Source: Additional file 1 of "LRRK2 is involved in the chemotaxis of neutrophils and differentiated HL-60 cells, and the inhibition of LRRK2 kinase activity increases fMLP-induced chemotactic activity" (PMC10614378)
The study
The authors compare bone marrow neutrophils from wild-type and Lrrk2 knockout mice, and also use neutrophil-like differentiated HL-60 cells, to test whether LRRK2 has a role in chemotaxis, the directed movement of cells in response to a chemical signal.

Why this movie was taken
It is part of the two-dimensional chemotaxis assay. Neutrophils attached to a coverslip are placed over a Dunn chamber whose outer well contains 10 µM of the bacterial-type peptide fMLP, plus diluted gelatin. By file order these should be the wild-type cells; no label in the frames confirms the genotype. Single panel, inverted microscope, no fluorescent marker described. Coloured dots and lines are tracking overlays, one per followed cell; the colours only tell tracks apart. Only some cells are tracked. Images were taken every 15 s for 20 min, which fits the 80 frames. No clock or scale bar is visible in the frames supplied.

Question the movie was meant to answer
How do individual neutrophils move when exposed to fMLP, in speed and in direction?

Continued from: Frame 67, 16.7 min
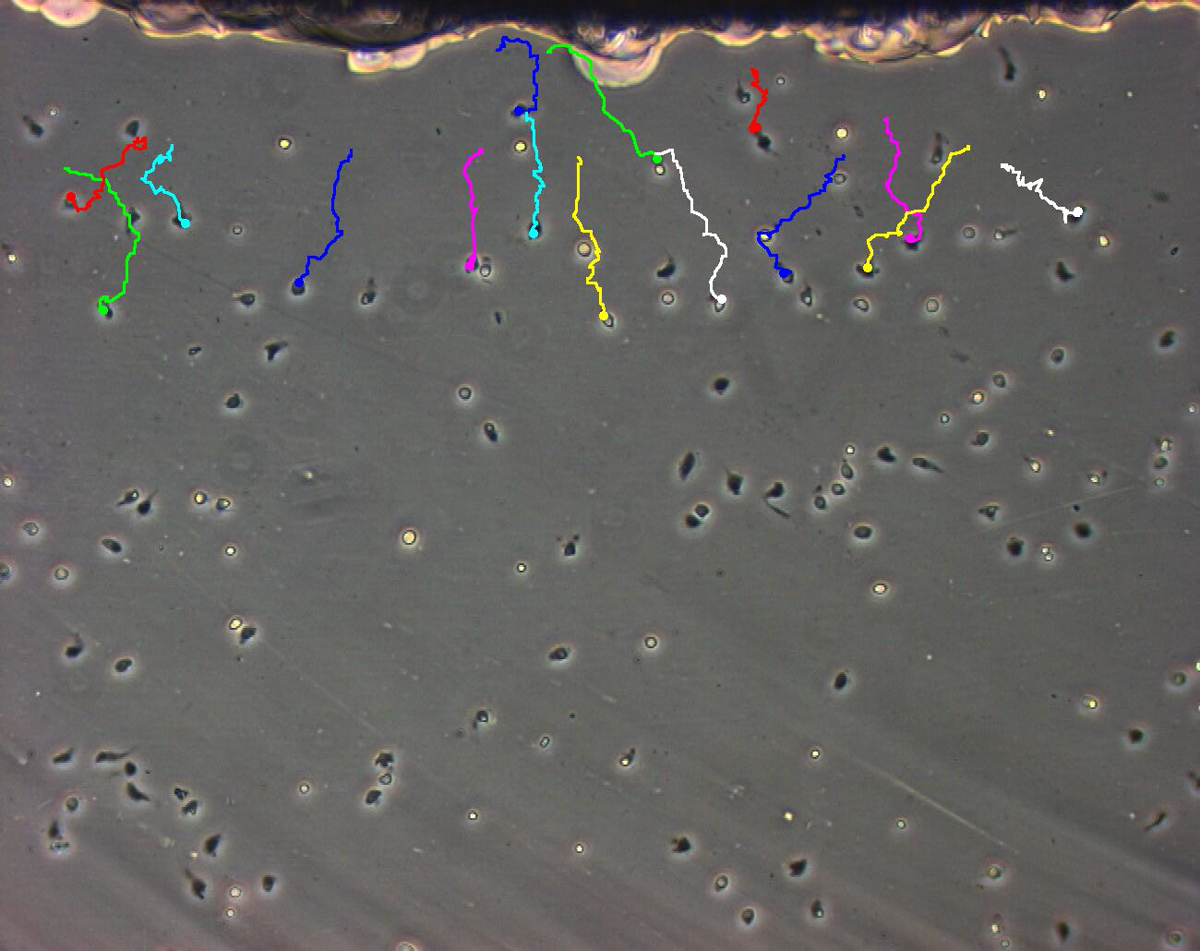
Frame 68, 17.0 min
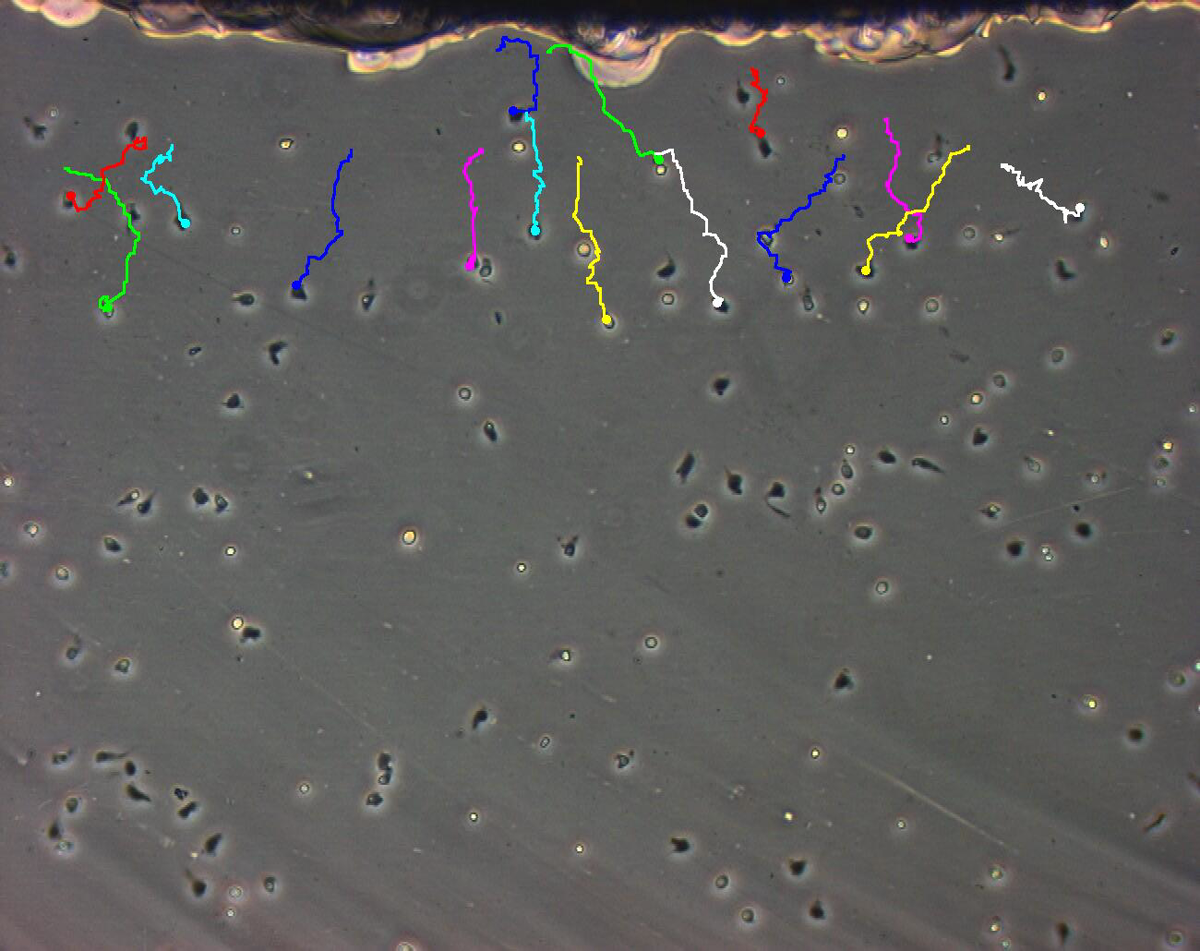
Over these 15 s the neutrophils mainly change their grip on the surface. Tracked cells shift by less than half a body length, some outward, some not at all and a few slightly back toward the border, so this step neither strengthens nor weakens the bias.

Spreading is abrupt in several cells. One tracked cell right of center goes from bright and tapered to dark and broad, and two neighbouring untracked cells on the left flatten together almost in place. New integrin adhesions probably let Rac-driven actin pull these bodies flat. The pair's shared timing could reflect a local signal, but coincidence is equally possible, since earlier neighbours changed in opposite ways.

Other dark cells, including one near the lower middle and one at lower left, become compact and bright, as contraction or adhesion loss would produce. A round cell just beyond the tracked band becomes teardrop-shaped without travelling, probably an early asymmetry that is not yet a committed polarity.

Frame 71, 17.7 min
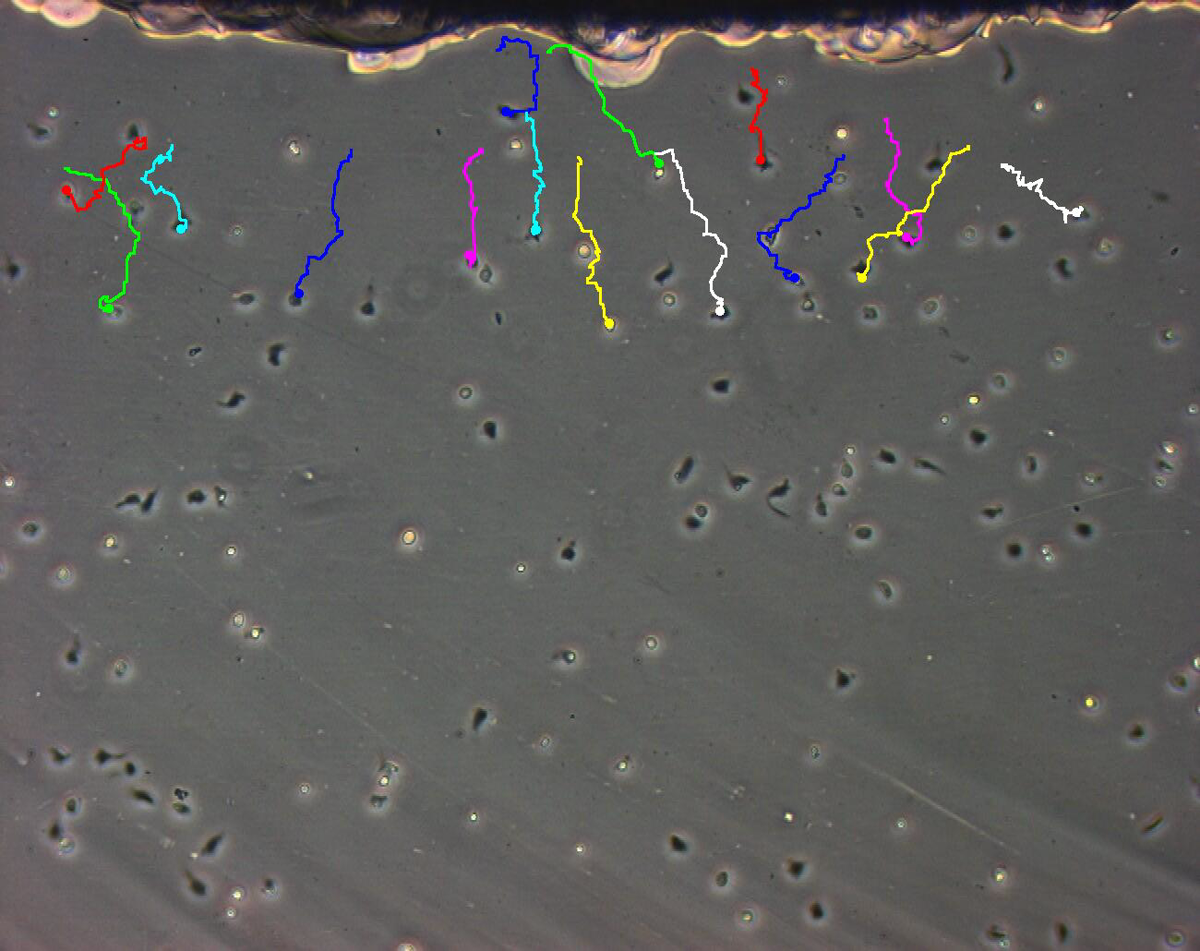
The neutrophils pause over these 45 s and mostly adjust their grip. Most tracked cells make small outward steps or none, while two near the left drift slightly back toward the border and two others mainly slip sideways. The clearest gain is in an edge cell right of center, but its body was already ahead of its marker, so the body itself advanced about one body length at most. It also shortens, probably as myosin pulls in its rear. The outward bias gains no support here.

On the right, an untracked bright cell lengthens while still bright, then becomes broad and dull within 15 s, and a second, bright and tapered, darkens into a spread body. This order suggests that polarisation can precede broad integrin adhesion. A third only dims without clearly changing outline, which the slightly softer focus could explain. Meanwhile, two dark cells on the left and two in a lower cluster compact and stay bright, consistent with lost adhesion or myosin contraction. Another spreads but reverses within 15 s, probably because its new adhesions failed to hold.

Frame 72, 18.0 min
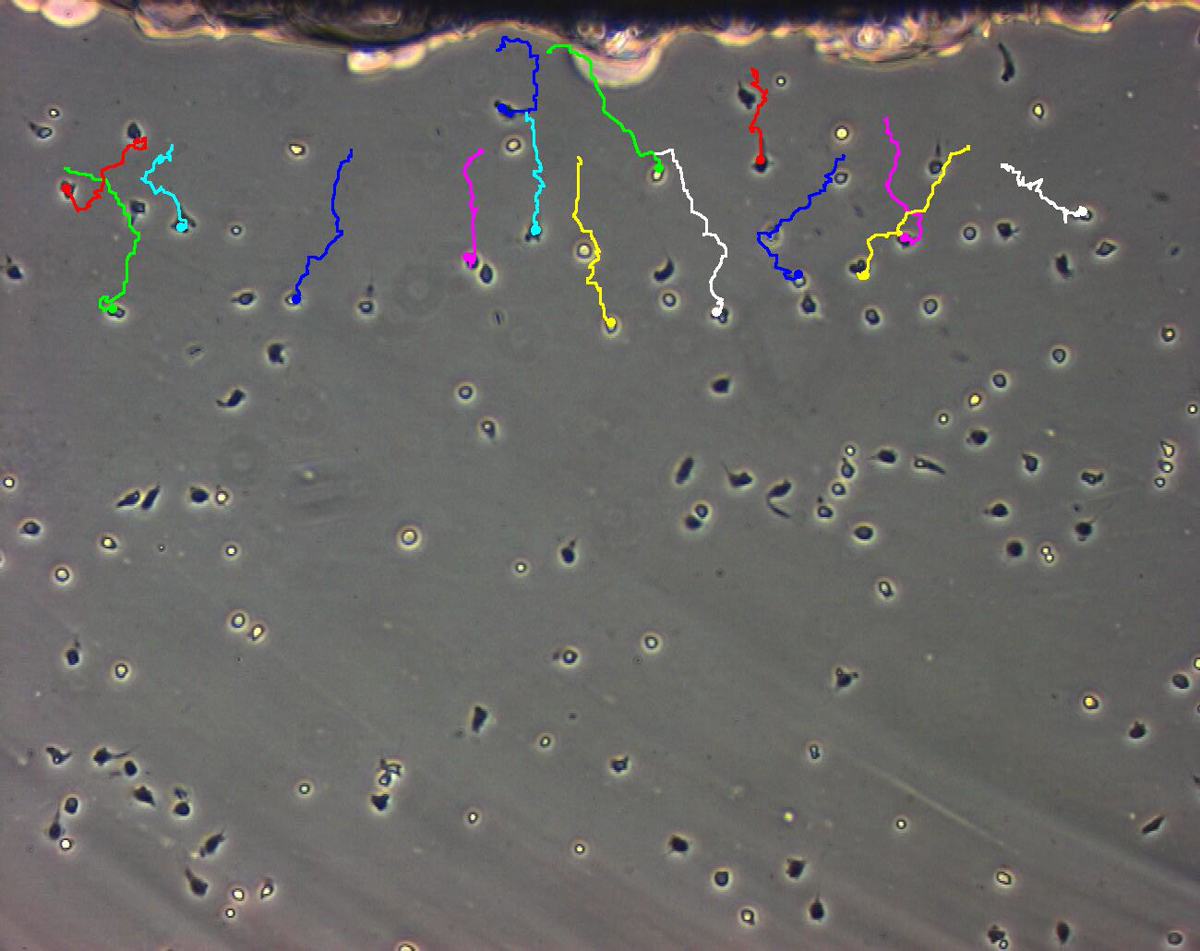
The neutrophils hold their ground over these 15 s: every tracked cell shifts by only a fraction of a body length, some outward, some sideways and a few slightly back. Such steps are within tracking jitter, so they say nothing new about directional bias or the fMLP source.

Sharper focus across the field now reveals thin processes and crisp outlines, so much of the apparent change in shape and brightness is optical. The two right-hand cells that had lengthened and darkened stay dark in this sharper view, which supports real spreading, whereas the one that had only dimmed is bright and angular again.

Some opposite changes are probably real. Near the lower middle, a bright cell becomes dark and angular, as adhesion and Rac-driven protrusion would produce, while a dark cell at lower left becomes bright and tapered, consistent with contraction or lost grip. On the right, an untracked cell is rounder, with a thin process still reaching toward the border. This is probably a rear attachment resisting myosin-driven retraction, but the body has not advanced enough to confirm its polarity.

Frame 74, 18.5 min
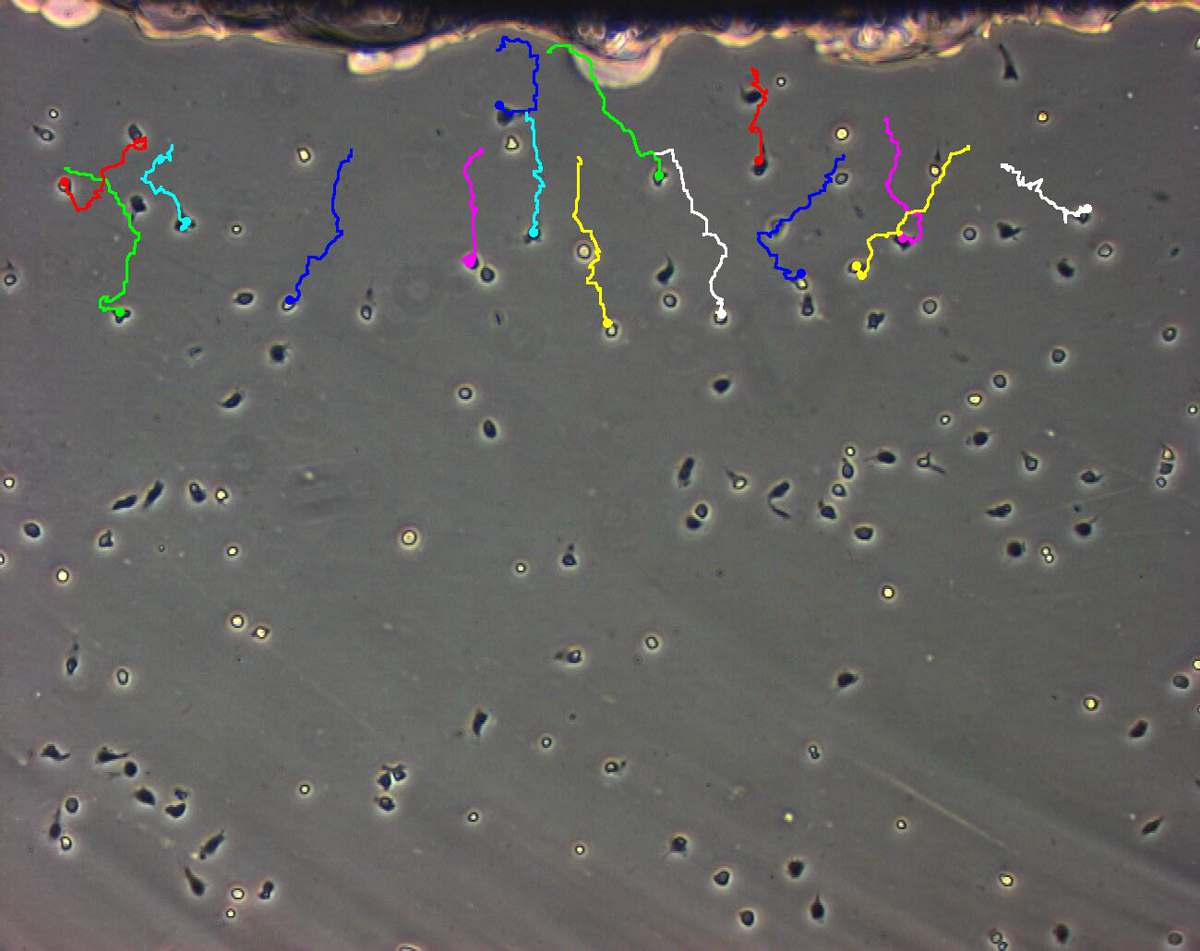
Over these 30 s the neutrophils remodel in place, and several pull in their bodies while their thin processes stay attached. On the right, an elongated untracked cell gathers progressively into a bright body at one end, leaving a thin tail. A spread cell nearby also becomes a bright round body with a process. The right-hand cell already reaching toward the border shrinks and brightens further, yet scarcely advances. Myosin contraction probably draws in the cell body while residual adhesions hold the tail; whether this is a pause or a rear that fails to release cannot yet be told.

Other cells spread meanwhile: an oval cell below the right-hand tracks becomes triangular, then lobed and dark, and a bright cell near the left border darkens. These opposite changes suggest that adhesion and Rac-driven protrusion are still controlled cell by cell.

Most tracked cells barely move. The leftmost outward-tracked cell slips sideways by less than half a body length, and one on the right shifts slightly back, adding no support for directional bias.

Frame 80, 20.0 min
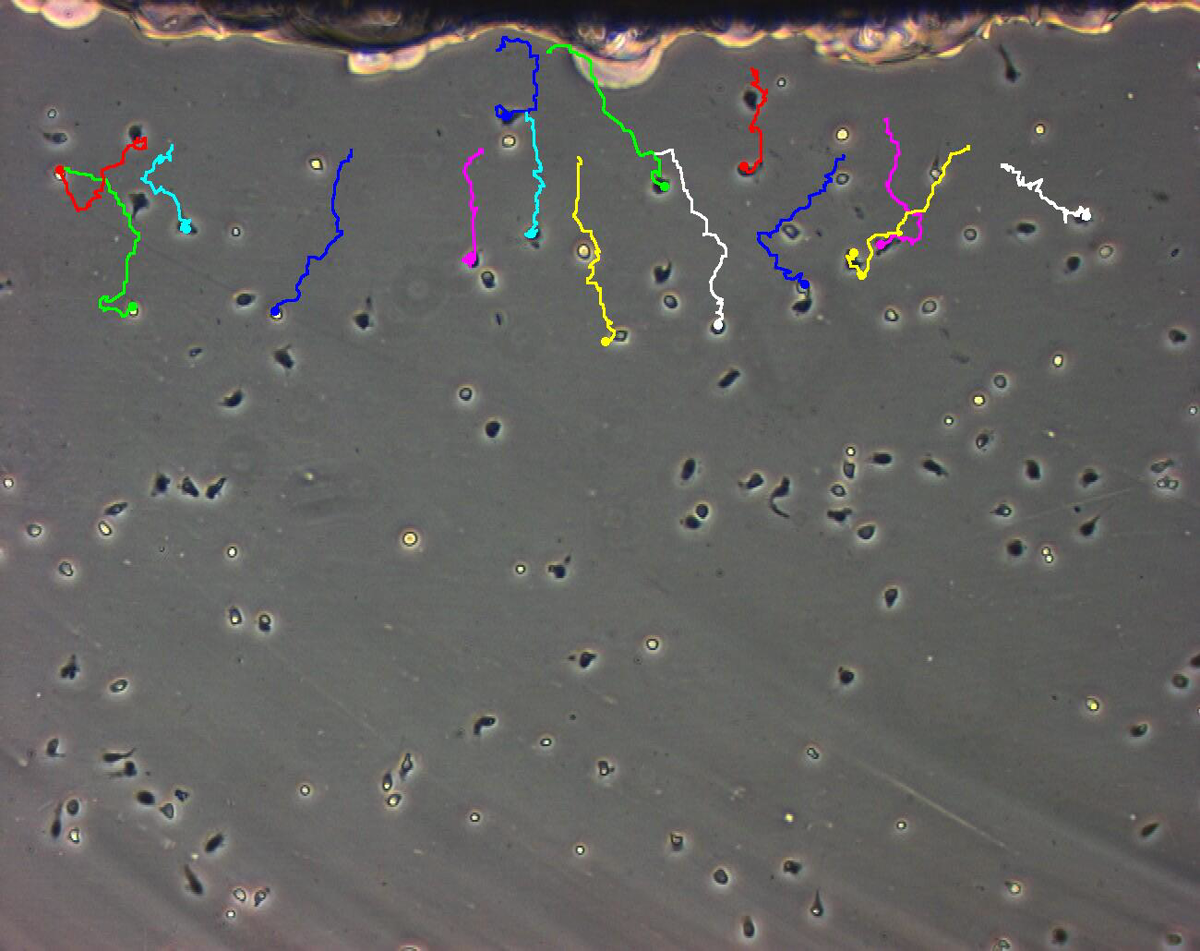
The neutrophils end the recording with uneven crawling and continued shape cycling. A left-hand tracked cell moves diagonally by about a body length, roughly half of it away from the border, and several others gain half a length or less. A central cell's marker slides outward off its body, which itself hardly advances. Two tracked cells slip sideways and two others, the leftmost and one on the right, turn back.

The two untracked right-hand cells that had rounded up with attached tails spread again by 19.0 min, almost in place, and remain spread. Their retraction was therefore a reversible pause, while the tailed cell nearer the border stays rounded. A bright round cell below them flattens by 19.5 min and stays flat, while a lobed cell nearer the tracked band compacts. Adhesion and myosin contraction probably reset repeatedly before Rac-driven protrusion resumes.

Over 20 min, all 15 tracked cells finish farther from the border, typically by several body lengths along wandering paths. This supports a shared directional bias in the followed cells, but cell selection and the unproven fMLP source prevent calling it chemotaxis from this movie alone; LRRK2's role needs the knockout comparison.

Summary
These neutrophils crawl by repeatedly rebuilding polarity. From other work, fMLP receptors signal through Gi and PI3K to drive Rac-dependent actin protrusion at the front, while RhoA and myosin II contract the rear. At 0 min most cells were compact and dispersed, with protrusions in no common direction. By 4.8 min tracked cells were mostly inching away from the border, while edge cells slid sideways or made little headway. Outward progress was strongest between about 5 and 17 min: by 10.9 min every tracked cell lay farther from the border than at the start, and by 16.7 min their paths were long but wandering. Progress then slowed, and by 20.0 min some cells had turned sideways or back. Throughout, cells rounded up and flattened, often reversibly and almost in place, probably as adhesion and contraction shifted. A few bright round cells were displaced suddenly, two toward the border and one away from it, as loosely held cells would be. Late frames show several untracked cells with long, tapered tails. Focus softened before 17.7 min and was restored at 18.0 min, so fine shape changes there are less certain.

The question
The movie answers this partly. The 15 followed cells crawl slowly, with pauses and turns, but share a direction: all finish farther from the border, by roughly 1.5 to 9 body lengths and typically 5 to 6. This averages about 0.3 body lengths per minute of net outward progress, or perhaps 3 µm/min assuming 10 µm cells. Path speed, taken in one-minute steps, is nearer 0.45 body lengths per minute; mouse marrow neutrophils in another fMLP chamber moved at about 9 µm/min (PMC3115979), but no scale bar allows a strict comparison. The tracks at 10.9, 16.7 and 20.0 min show this best, and 4.8 min shows the weak start. Directional bias is clear in the tracked set, and moving untracked cells lean the same way more weakly, so selection alone does not create it. Chemotaxis is not established, because the fMLP side is unidentified and no gradient-free control or labelled knockout is shown here. In the paper's dHL-60 movies of this type of assay, tracked cells also leave a similar-looking border, and the far border curves as the outer rim would; if this field is oriented alike, outward means toward fMLP.

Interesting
1. Outward progress rises, then falls: tracked cells gain about 0.2 body lengths per minute before 5 min, 0.35 from 5 to 17 min and 0.1 afterwards. A gradient may build and then flatten, or receptors may desensitise. I am fairly sure of the pattern in tracked cells, but untracked cells show no clear matching rise, so a field-wide cause is uncertain. Imaging a fluorescent tracer of similar size alongside the cells, and renewing the gradient late, would separate these.

2. Spreading and travel are only loosely coupled: cells round and flatten in place, tapered cells often stall, and some tracked cells advance while mostly compact. Adhesion may cycle independently of steering. I am moderately confident, given the focus change. Interference reflection microscopy with integrin blockade or ROCK inhibition could test it.

3. The tracked band moves more consistently than cells farther out. Beyond the border zone, moving untracked cells go outward in about 60 to 70% of 2.5-min intervals, against about 90% for tracked cells, and their mean gain, which includes stationary cells, is several-fold smaller. Cue steepness, adhesion or crowd dispersal near the border could explain this, or the choice of motile cells for tracking. I am fairly confident of the difference, but not of its cause. Tracking every cell, with uniform fMLP and reversed-gradient controls, would test it.

